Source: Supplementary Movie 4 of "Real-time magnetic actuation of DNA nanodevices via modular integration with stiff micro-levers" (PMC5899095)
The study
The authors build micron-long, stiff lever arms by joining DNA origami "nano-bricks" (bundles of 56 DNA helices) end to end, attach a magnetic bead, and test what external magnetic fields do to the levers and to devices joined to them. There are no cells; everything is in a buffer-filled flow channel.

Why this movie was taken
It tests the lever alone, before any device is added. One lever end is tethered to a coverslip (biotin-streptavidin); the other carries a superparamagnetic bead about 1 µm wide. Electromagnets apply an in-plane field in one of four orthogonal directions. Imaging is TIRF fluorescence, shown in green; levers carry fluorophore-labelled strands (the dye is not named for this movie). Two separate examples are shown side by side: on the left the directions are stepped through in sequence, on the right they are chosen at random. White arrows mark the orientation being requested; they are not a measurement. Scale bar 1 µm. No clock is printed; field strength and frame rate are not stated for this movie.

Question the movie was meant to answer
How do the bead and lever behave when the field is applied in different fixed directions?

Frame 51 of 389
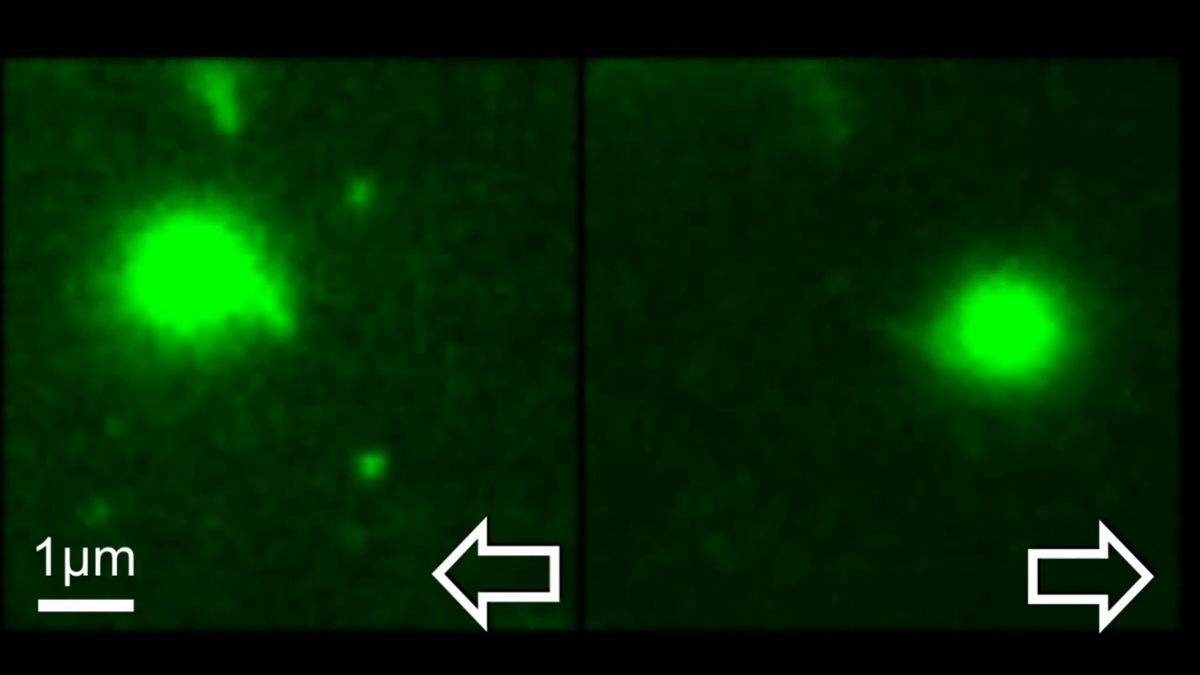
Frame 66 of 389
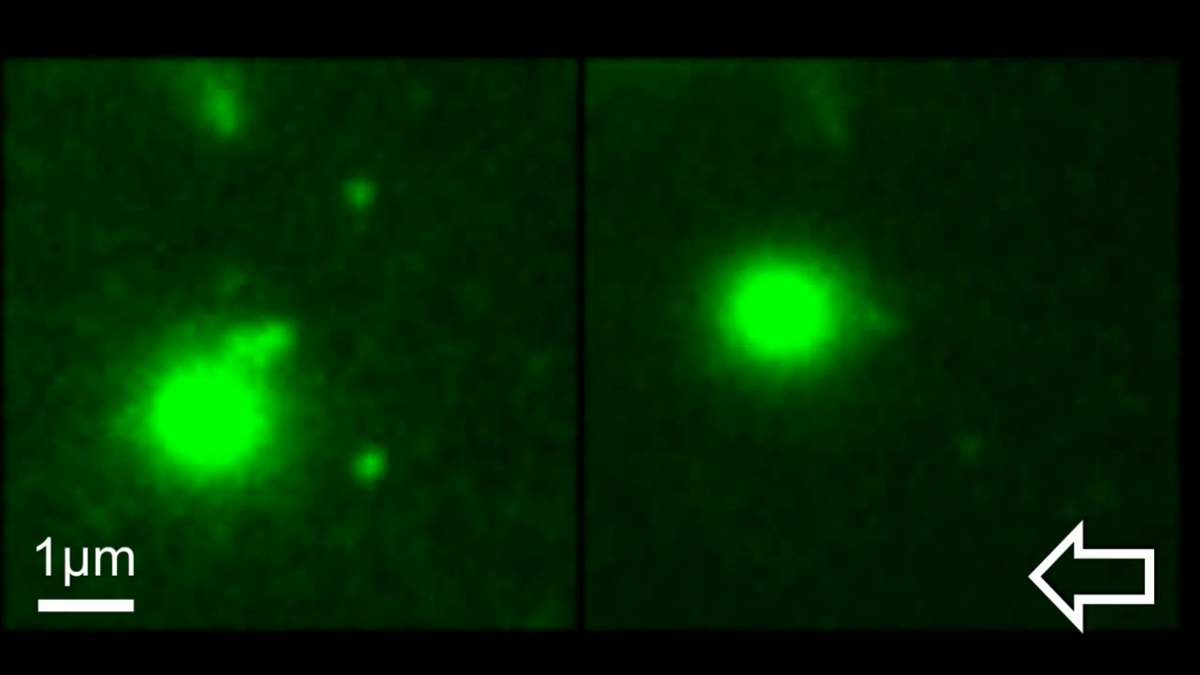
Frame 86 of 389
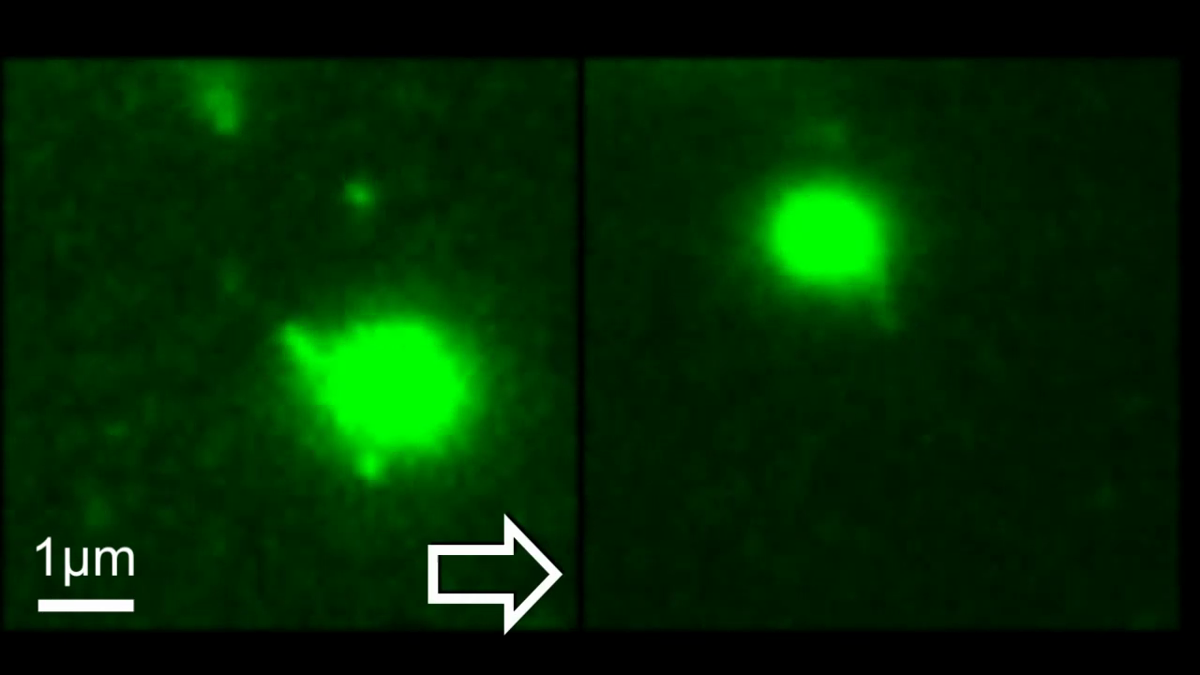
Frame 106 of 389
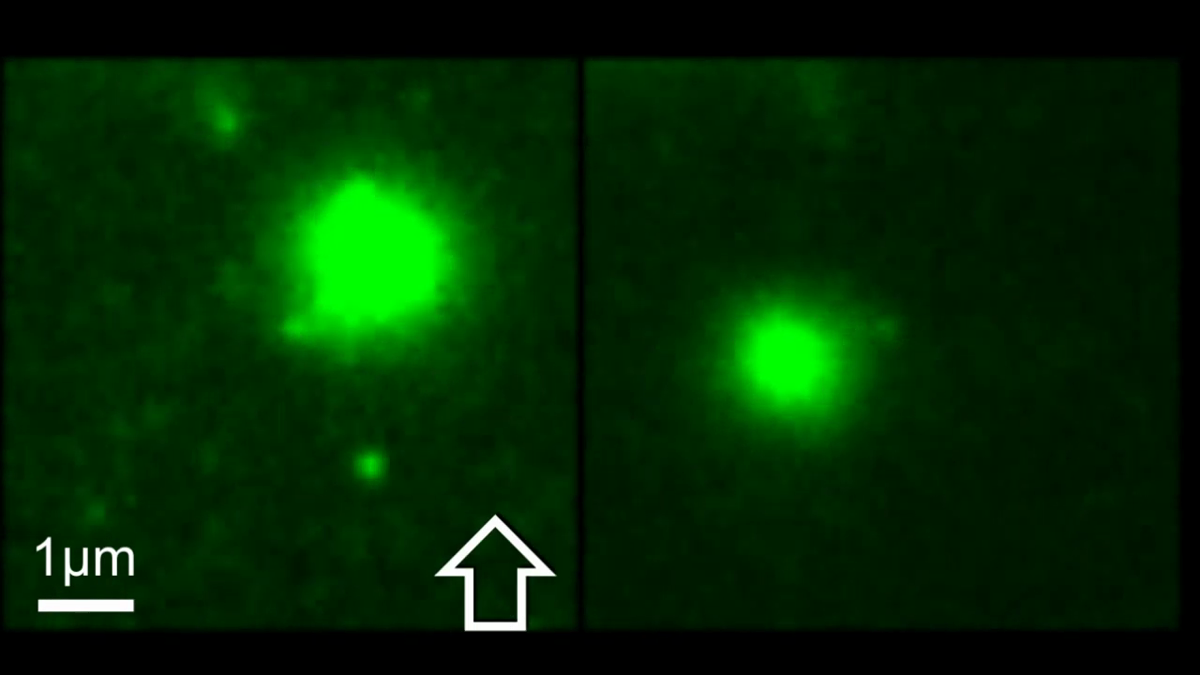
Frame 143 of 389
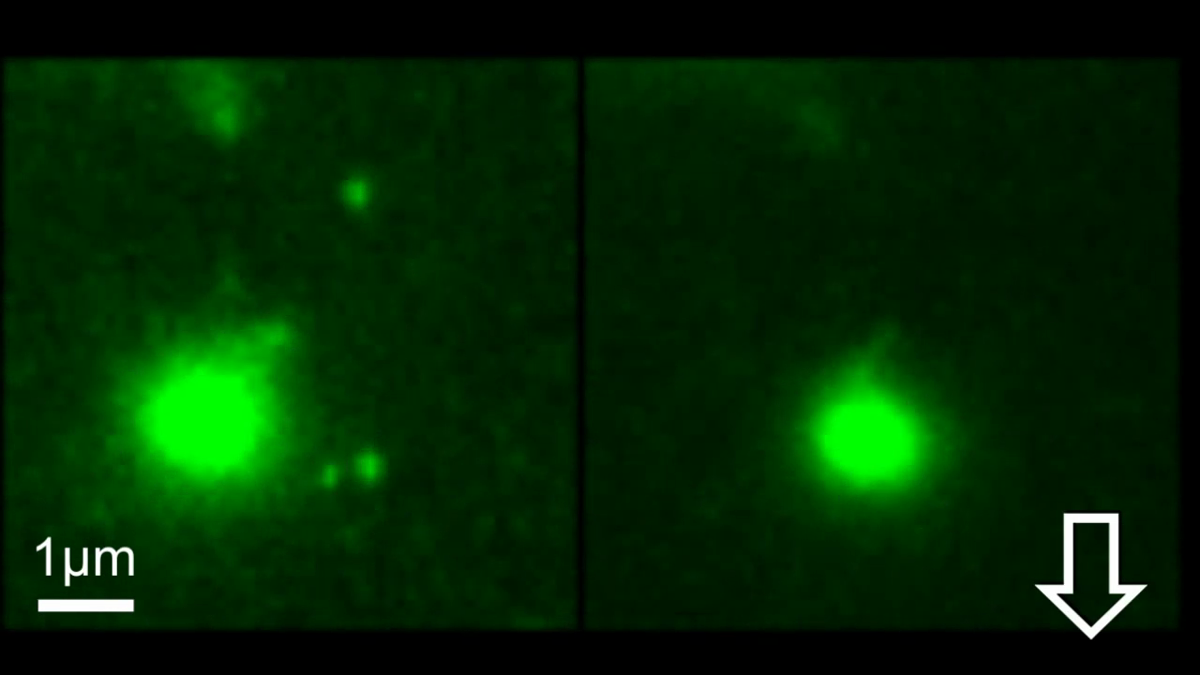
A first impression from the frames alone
Every 180° reversal turns counterclockwise, so the seven-step request list gives one net turn per pass. Seen: the three kinds of reversal start from three different directions and sweep through three different sides of the anchor (up, left, right), yet all turn counterclockwise. Quarter turns go either way by the shorter route. Adding the steps of the repeated list gives about +360° per pass, so the choice made at each reversal is rectified into net rotation. Inference: one fixed obstacle or stuck spot on the glass cannot explain this, because the avoided side changes with the starting direction. A moment merely set at an angle to the lever also does not suffice. Once aligned with the old field, that moment is exactly antiparallel to the reversed field and neither sense is favoured. A bias needs a small counterclockwise displacement of the moment during the hold (anchor twist, surface drag, imperfectly opposed magnets) or a field that rotates through an intermediate direction while switching. The seven flips are repeats of three request types, so they are not seven independent trials.

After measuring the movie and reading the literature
About-turns all go counterclockwise, probably following the field
One magnetically steered DNA lever told to point the opposite way swung round counterclockwise 7 of 7 times, and its swings look more like a lever following a field that was itself turned round than a lever choosing a side, although the field was never recorded.

What is seen: in one lever, all 7 of 7 half-turn orders were carried out counterclockwise (right to left 3, up to down 2, down to up 2), while 10 of 10 quarter turns took the shorter way, 8 of them clockwise. The arrows repeat one seven-step list, and each full pass adds one counterclockwise turn. There are only three kinds of reversal, and no other movie opened tests them (0 of 5), so nothing is claimed about levers in general.

What is untested: the cause. It needs the coil currents, a mirrored list and more levers, none of which is in these files. The arrows do not help; each appears when the lever is already 75-135 deg into its reversal.

The likeliest reading is that the field was swept round and the lever followed. Quarter turns of both levers are even in time (ratio 1.00, CI 0.87-1.21, 29 turns), where an instantly switched field predicts 1.95. That alone says little about reversals, because two coils fading into each other would also turn the field evenly in a quarter turn but pass through zero in a half turn. I therefore fitted that model too. A sweep described the 17 right-hand transitions best with the fewest parameters; it beat an instant switch in 7 of 7 reversals but the cross-fade in only 5 of 7. The margin over the cross-fade is moderate, and correlated residuals make it look larger than it is.

Several results do not favour the sweep. Fits of single transitions are divided (22 ramp, 13 step, 1 tie). The ratio of reversal to quarter-turn duration (2.1 by medians, 1.7 by means) includes the 1.5 expected of an instant switch. Fluctuations during holds are compatible with a slow lever, which an instant switch needs. I put the sweep at about 60%.

The main rival is magnetic. If the bead's permanent moment is not lined up with its easy axis, every reversal turns the same way. PMC13626079 shows such a preferred sense in bead dimers, and the source paper cites both components for this bead. With an instant switch this model fits worst, but it was not tested with gradual ramps. The first reader did not raise it. Memory of the previous move fails for down to up (2 of 2), and a fixed stray field fails because opposite reversals pass opposite sides.

The source paper's Figs 2, 4 and 5, its SI legends and the movie descriptions show rotation and holds, not transitions. What remains new is a count in one lever. The first reader's count is right; its idea of a lever property is possible but less likely than a property of the command.

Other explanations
1. Body-fixed magnetic bias, about 28%: permanent moment not lined up with the bead's induced easy axis gives one turning sense at all reversals. FOR: the paper cites both components for MyOne beads; PMC13626079 shows a preferred sense on field reversal set by roll state; it covers all three reversal types. AGAINST: with an instant step it fitted worst (rms 9.9 deg). NOT TESTED with gradual coil ramps; the cross-fade model with free kicks, the nearest proxy, is only moderately worse than a sweep. The first reader did not raise it.
2. Counterclockwise hold offset, anchor twist or imperfectly opposed magnets, about 6%: pre-flip mean offsets are mixed in sign (0.3, 7.8, 8.1, -5.2, 0.1, -0.1, -6.4 deg), but only against nominal axes. The left lever makes about five counterclockwise turns with no visible wind-up.
3. Memory of the previous move (friction, core remanence), about 2%: predicts clockwise for D>U, seen counterclockwise 2 of 2. Some holds do stop short in the direction of approach (L: +11, +5 from D, -5 to +2 from R), so memory may exist, but it does not set the sense.
4. Fixed stray field or obstacle: not sufficient alone, as U>D passes left and D>U passes right.
5. Chance, about 4%.

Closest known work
PMC13626079 (passages opened): nearest on reversals. Superparamagnetic dimers under periodic field reversal make about 180 deg turns, both senses seen, with a roll-dependent preferred sense at low field. Same: one body-fixed bias can set turning sense. Differs: untethered 3 um bead dimers, one coil axis, no DNA lever or four-direction list.
PMC5899095 (source, passages opened): same lever following rotating fields; reversal sense not discussed in passages read.
PMC13579214 (passages opened): tethered origami rotors with magnetic nanocubes, clamping and rotation; no reversal sense found.
PMC12895231 (abstract only): origin of bead anisotropy.
Left as new: only the count, 7 of 7 counterclockwise reversals and +360 deg per list in one lever, cause unknown. Five searches run.

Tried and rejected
Spot area as a sign of the field passing through zero: the count included the drawn arrow; discarded. Hold autocorrelation to get the lever's own lag: lag-1 0.31 and 0.26, compatible with the 2-4 frame lags a step field needs, and rejecting lags of 1 frame or less if taken at face value; holds are short and include wander, so it does not support either reading. Automatic arrow reading in the left panel confused U with L; set by hand. Movie 3 tracking failed. The first step fit with free kicks (rms 7.7) was poorly optimised and is replaced by a check. The last right-panel window is truncated. My first version put the sweep at 70% and misstated how late the arrows appear; both corrected.

